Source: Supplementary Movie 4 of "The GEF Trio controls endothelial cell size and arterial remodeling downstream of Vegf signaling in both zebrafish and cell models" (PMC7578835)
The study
The authors ask what sets the diameter of developing arteries. They alter Vegf signalling, blood flow and regulators of the actin cytoskeleton in zebrafish embryos and cultured human endothelial cells, then measure vessel diameter and endothelial cell number and size.

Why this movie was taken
It is the wild-type reference, with no overexpression, for a companion movie of embryos overexpressing the growth factor plgf in trunk muscle. It follows an arterial intersegmental vessel (aISV) in the trunk of a living embryo of the line Tg(fli1a:lifeactEGFP), in which lifeact-EGFP labels F-actin in endothelial cells. Single panel, confocal time-lapse; the paper says z-stacks are shown as maximum projections. The display appears to be inverted greyscale, so darker means more signal. Printed clock, bottom left: 28 to 48 hours post fertilization (hpf), 32 frames; the interval is not stated. The printed scale bar is 25 µm (the written description says 20 µm).

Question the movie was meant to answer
How do the shape and width of an aISV and the outlines of its endothelial cells change over this period in a wild-type embryo?

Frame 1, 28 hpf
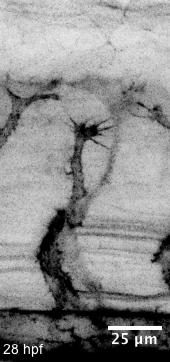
An intersegmental artery is being built here by a few endothelial cells that left the dorsal aorta and are migrating dorsally between the somites. In other zebrafish work, Vegf from surrounding tissue drives this sprouting: a tip cell leads with actin-rich filopodia, stalk cells follow, and at the dorsal roof the tip branches and joins its neighbours into the dorsal longitudinal anastomotic vessel (DLAV). A lumen then opens and blood flow begins. Cell number, cell size and cortical actin could all set the final diameter. This wild-type embryo provides the baseline for those changes, with lifeact-EGFP marking endothelial F-actin.

At 28 hpf the central sprout is still migrating. Its tip carries a dense F-actin cluster and long filopodia, and ends roughly 15–20 µm short of the dorsal roof. The stalk behind it is only about 4–5 µm wide, whereas the base above the aorta is broader and rich in F-actin, probably because cell bodies or overlapping cells lie there. No lumen can be made out. A neighbouring sprout is further ahead, already splitting into a T along the future DLAV. The faint process arching from the mid-stalk may be a second branch or the opposite side's sprout, overlaid by projection.

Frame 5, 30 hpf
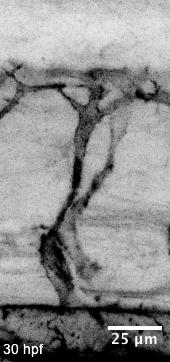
The tip cell has finished its climb and is now joining its neighbours to build the DLAV. Within about two hours its front covered the remaining 20 µm or so. Its filopodial cluster broadened, then forked near the roof, with fine protrusions probing from both arms. By 30 hpf F-actin-rich bridges run to the sprouts on both sides. In other zebrafish work, such contacts first form through filopodia and then gain VE-cadherin junctions; this reporter shows cortical actin, so touching is visible but sealed junctions are not.

The stalk stays thin, about 4 µm mid-length, and its lower part looks stretched as F-actin at the base becomes less dense and more clearly outlined. Endothelial cells are probably elongating or moving dorsally from the base. No continuous lumen can be made out.

The fainter process now continues past the crossing point toward the aorta, so it is more likely the opposite side's sprout than a branch.

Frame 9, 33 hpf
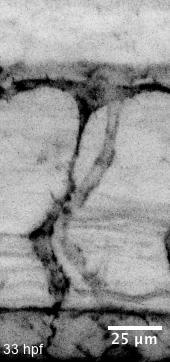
The central sprout is turning from a migrating chain into part of a connected network, but it has not inflated. Along the roof, the loose forks and gaps between arms have closed into thick, F-actin-rich cables on both sides, with only short filopodia left, so the DLAV is consolidating.

A dense F-actin region shifted some 20 µm from mid-stalk to the DLAV junction by about 32 hpf, leaving the upper stalk only 2–3 µm wide. A cell body probably moved dorsally and stretched the stalk behind it, though actin redistribution within one cell is possible. Beaded F-actin and small protrusions mid-stalk, above the broader lower part, may mark where two cells meet.

The opposite-side vessel is ahead: its upper part now shows two parallel F-actin edges around a paler core, about 6 µm across, suggesting an opening lumen. Flow is not visible with this label. No such core is evident in the central stalk, so neighbouring vessels evidently widen at different times.

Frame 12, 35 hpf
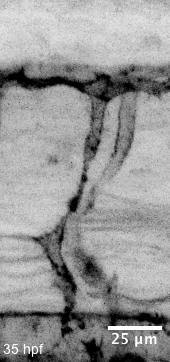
The central vessel is now widening, but in segments. Its upper stalk thickened from 2–3 µm at 33 hpf to about 6–7 µm at 35 hpf, and its F-actin changed from one dense strand to two edges around a paler core. This suggests a lumen opening below the DLAV junction, though a nucleus or cell body moving into the stalk would also leave a pale centre; the F-actin-rich bulge at its lower end may be such a body.

The lower segment also shows F-actin edges around a paler interior, while the mid-stalk between them stays only about 3 µm wide, with dense F-actin knots. These probably mark a cell–cell contact not yet hollowed out, so a continuous tube is unlikely.

The opposite-side vessel keeps widening, from about 6 to 8 µm. In other zebrafish work, blood pressure pushes lumens into these sprouts while cortical actin resists it, but flow cannot be seen here. Beside its base a faint, thin process stood in the somite at 33–34 hpf and was shorter by 35 hpf, when a dense F-actin patch filled the vessel's lower part. The process may be a secondary sprout from the vein, which in other work starts at about 30–32 hpf (PMC6737902); the patch may be a cell body or rearranging cell.

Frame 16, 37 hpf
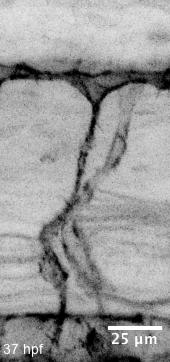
The central vessel has lost its upper wide segment: its cells are still rearranging, and any lumen there was not stable. The pale core drew back dorsally until only a triangular F-actin-edged pocket remained at the DLAV junction, while the upper stalk thinned from 6–7 to about 3 µm. A dense F-actin knot apparently travelled some 40 µm up the stalk over the same period, following the shrinking segment. Probably the dorsal cell's body and rear withdrew into the DLAV, carrying its contact with the cell below; collapse of a short-lived lumen is the alternative. This weakens my 35 hpf reading that the vessel was widening.

Below the bend, an F-actin-outlined bulge about 10 µm wide formed as the base thinned to about 3 µm, so a cell body or isolated lumen pocket probably lies there.

The opposite-side vessel is remodelling too: its dense lower patch opened into two edges about 8 µm apart, but its middle stayed narrow and its upper part did not keep widening.

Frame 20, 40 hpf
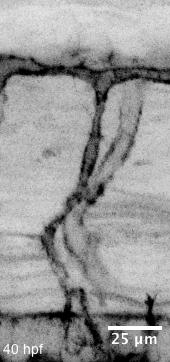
The central vessel is being re-opened from its dorsal end. An F-actin-edged, paler segment 6–7 µm wide appeared below the DLAV junction by about 38 hpf, then extended ventrally. By 40 hpf its widest part lies mid-stalk and a neck of about 4 µm has formed behind it. A lumen pushing down from the DLAV could do this, but the returning neck also fits a cell body sliding ventrally. This return makes temporary lumen collapse at 37 hpf more plausible than I allowed. The lower bulge slimmed to about 5 µm, so it was not lasting widening.

The opposite-side vessel has widened more steadily: two F-actin edges about 9 µm apart now line most of its upper part, although dense F-actin still marks the crossing.

A new F-actin-rich sprout rose beside the base and now appears to touch it; another stands farther along. Both are probably secondary sprouts from the cardinal vein, which in other zebrafish work turn some intersegmental vessels venous. Projection cannot prove a connection here.

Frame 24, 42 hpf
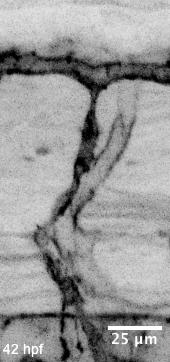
The central vessel is still opening and closing in isolated segments while its base gains a second root. Its mid-stalk swelling slimmed around 41 hpf, re-formed as a tapered pocket about 8 µm wide with F-actin edges and a paler core, then lost most of that core by 42 hpf as F-actin condensed into clumps, leaving a small ring at the lower end. A neck of about 3 µm separates it from the DLAV, so nothing shows a continuous tube. An unstable lumen pocket fits this, as does a contracting, rearranging cell body; the steady ventral extension I suggested at 40 hpf did not continue.

At the base, the original aortic root and the contacting sprout ran together into the lower stalk by 41 hpf, as an inverted Y with a paler interior. By 42 hpf dense F-actin filled that junction and an F-actin-rich oblique trunk had broadened over the aorta below it. The sprout has probably joined. In other zebrafish work, such three-way connections to aorta and vein are common, even in at least 77.5% of vessels that stay arterial (PMC6737902), so the outcome is open. The sprout farther along disappeared by about 41 hpf, so it was transient or left the imaged volume.

The neighbours are maturing faster. The opposite-side vessel lost its dense patch at the crossing and keeps edges about 8 µm apart through it, and the DLAV has broadened to about 7–8 µm as its two F-actin edges, already separable at 40 hpf, moved farther apart, probably around a lumen.

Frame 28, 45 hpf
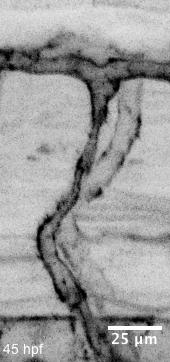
The central vessel is joining its separate segments into what looks like a nearly continuous tube, from the bottom up, as its base exchanges one root for another. By about 43–44 hpf the dense F-actin in its lower stalk had cleared into two edges around a paler core, now about 8–10 µm wide at and below the bend and about 6 µm at the base. The mid-stalk pocket re-formed to about 8 µm, with an F-actin ring at its lower end, then slimmed to about 5 µm as the dense stretch below the ring opened. Meanwhile the neck gave way to a funnel descending from the DLAV. Probably pockets on either side of a cell–cell contact merged and shared their fluid, though cell bodies moving away could also even out the stalk.

The straight root into the aorta fragmented and could no longer be followed by about 44 hpf, while the lower tube now runs directly into the oblique trunk, which follows the secondary sprout's course over the aorta. In other zebrafish work, an intersegmental vessel that keeps the venous sprout and loses its aortic root becomes a vein (PMC6737902). This vessel, listed as arterial, may therefore be turning venous; flow direction is not visible, and projection could hide a remaining aortic root. The lower stalk cleared as the trunk widened, so its lumen may have opened from that side. The opposite-side vessel stays about 9–10 µm wide; oblique F-actin lines across its wall are probably cell borders.

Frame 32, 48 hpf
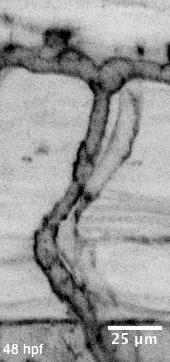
The central vessel has become a tube-like segment along almost its whole length, with the final opening coming from the dorsal end. By about 46 hpf the DLAV funnel had extended into two parallel F-actin edges about 8 µm apart, replacing the 5 µm neck. The mid-stalk then widened to about 8–9 µm, and the bend remains about 10 µm across. So the bottom-up joining I described at 45 hpf was only part of the process: segments opened from both ends. The stretch at the crossing lags at about 6 µm, and continuous flow is not shown.

F-actin lines now cross the mid-stalk and lower wall obliquely, probably borders between cells arranged around a shared lumen. Pressure may be holding this caliber against cortical actin, a guess this label cannot test.

The DLAV bulges on either side of a notch, while dense F-actin persists at the junction corners, perhaps reinforcing cell contacts. Above it, an F-actin-rich cell extended protrusions, then compacted. The opposite-side vessel stayed wide but tapers at the crossing.

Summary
Endothelial cells build an intersegmental vessel by migrating, joining neighbours and rearranging around a lumen, while cortical actin shapes their walls. Between 28 and 30 hpf the tip cell, bearing F-actin-rich filopodia, reached the dorsal roof and met its neighbours. By 33 hpf the filopodia were few and the DLAV had consolidated, but the stalk behind had stretched to 2–3 µm. From 35 to 42 hpf the vessel opened only in segments: pale, F-actin-edged pockets appeared, shrank and re-formed, and the upper stalk was again about 3 µm wide at 37 hpf. Unstable lumens or shifting cell bodies could each explain this. Meanwhile a sprout rose beside the base from about 38 hpf and met the lower stalk at 40–42 hpf. From 43 hpf the lower stalk cleared and continued into that sprout's oblique trunk as the straight root to the aorta was lost from view; after 45 hpf a funnel from the DLAV replaced the dorsal neck. By 48 hpf the vessel looked like a nearly continuous tube. In other zebrafish work, blood pressure opens such lumens against cortical actin; neither pressure, flow nor lumen was labelled here.

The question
The movie answers this partly. Vessel shape is clear: a migrating sprout (28 hpf) becomes a thin connected strand (33 and 37 hpf), then a beaded, segmented vessel (42 hpf), then a smoother tube (48 hpf). Width does not rise steadily. The upper stalk goes from 4–5 µm to 2–3, 6–7, 3 and finally 8–9 µm, so most lasting widening comes after 42 hpf. Cell outlines are answered poorly: at 48 hpf oblique F-actin lines suggest borders between cells sharing the wall, but earlier outlines overlap in dense F-actin, and cells cannot be counted or measured. One vessel cannot show wild-type variation or what sets diameter, and this one's exchange of roots makes it an uncertain arterial reference.

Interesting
First, opening was reversible, with pockets lost at 37 and 42 hpf. Early lumens may collapse until they connect and share pressure. In other zebrafish work, a thin aortic root and lumen collapse with reconnection mark vessels losing the aorta (PMC6737902), which would fit here. Confidence is moderate; a luminal membrane marker, nuclear label and flow tracer would separate collapse from moving cell bodies.

Second, the base changed its attachment. At 37–42 hpf a thin, straight strand ran into the aorta; after about 44 hpf it could not be followed, and the tube continued obliquely over the aorta along the secondary sprout's course. In other zebrafish work this is how an intersegmental vessel becomes a vein (PMC6737902), although the movie is labelled arterial. In the companion plgf movie the vessel keeps a broad base on the aorta, with a filopodia-bearing sprout beside it at 48 hpf. Confidence is moderate for the exchange of roots and lower for venous fate; arterial–venous reporters and flow direction would test it.

Third, the opposite-side vessel widened first, yet by 48 hpf tapered at the crossing as the central vessel opened. Flow redistribution could narrow it, or it may have left the projected volume. Confidence is low; deeper stacks with tracked blood cells, and blocking flow, would test this.

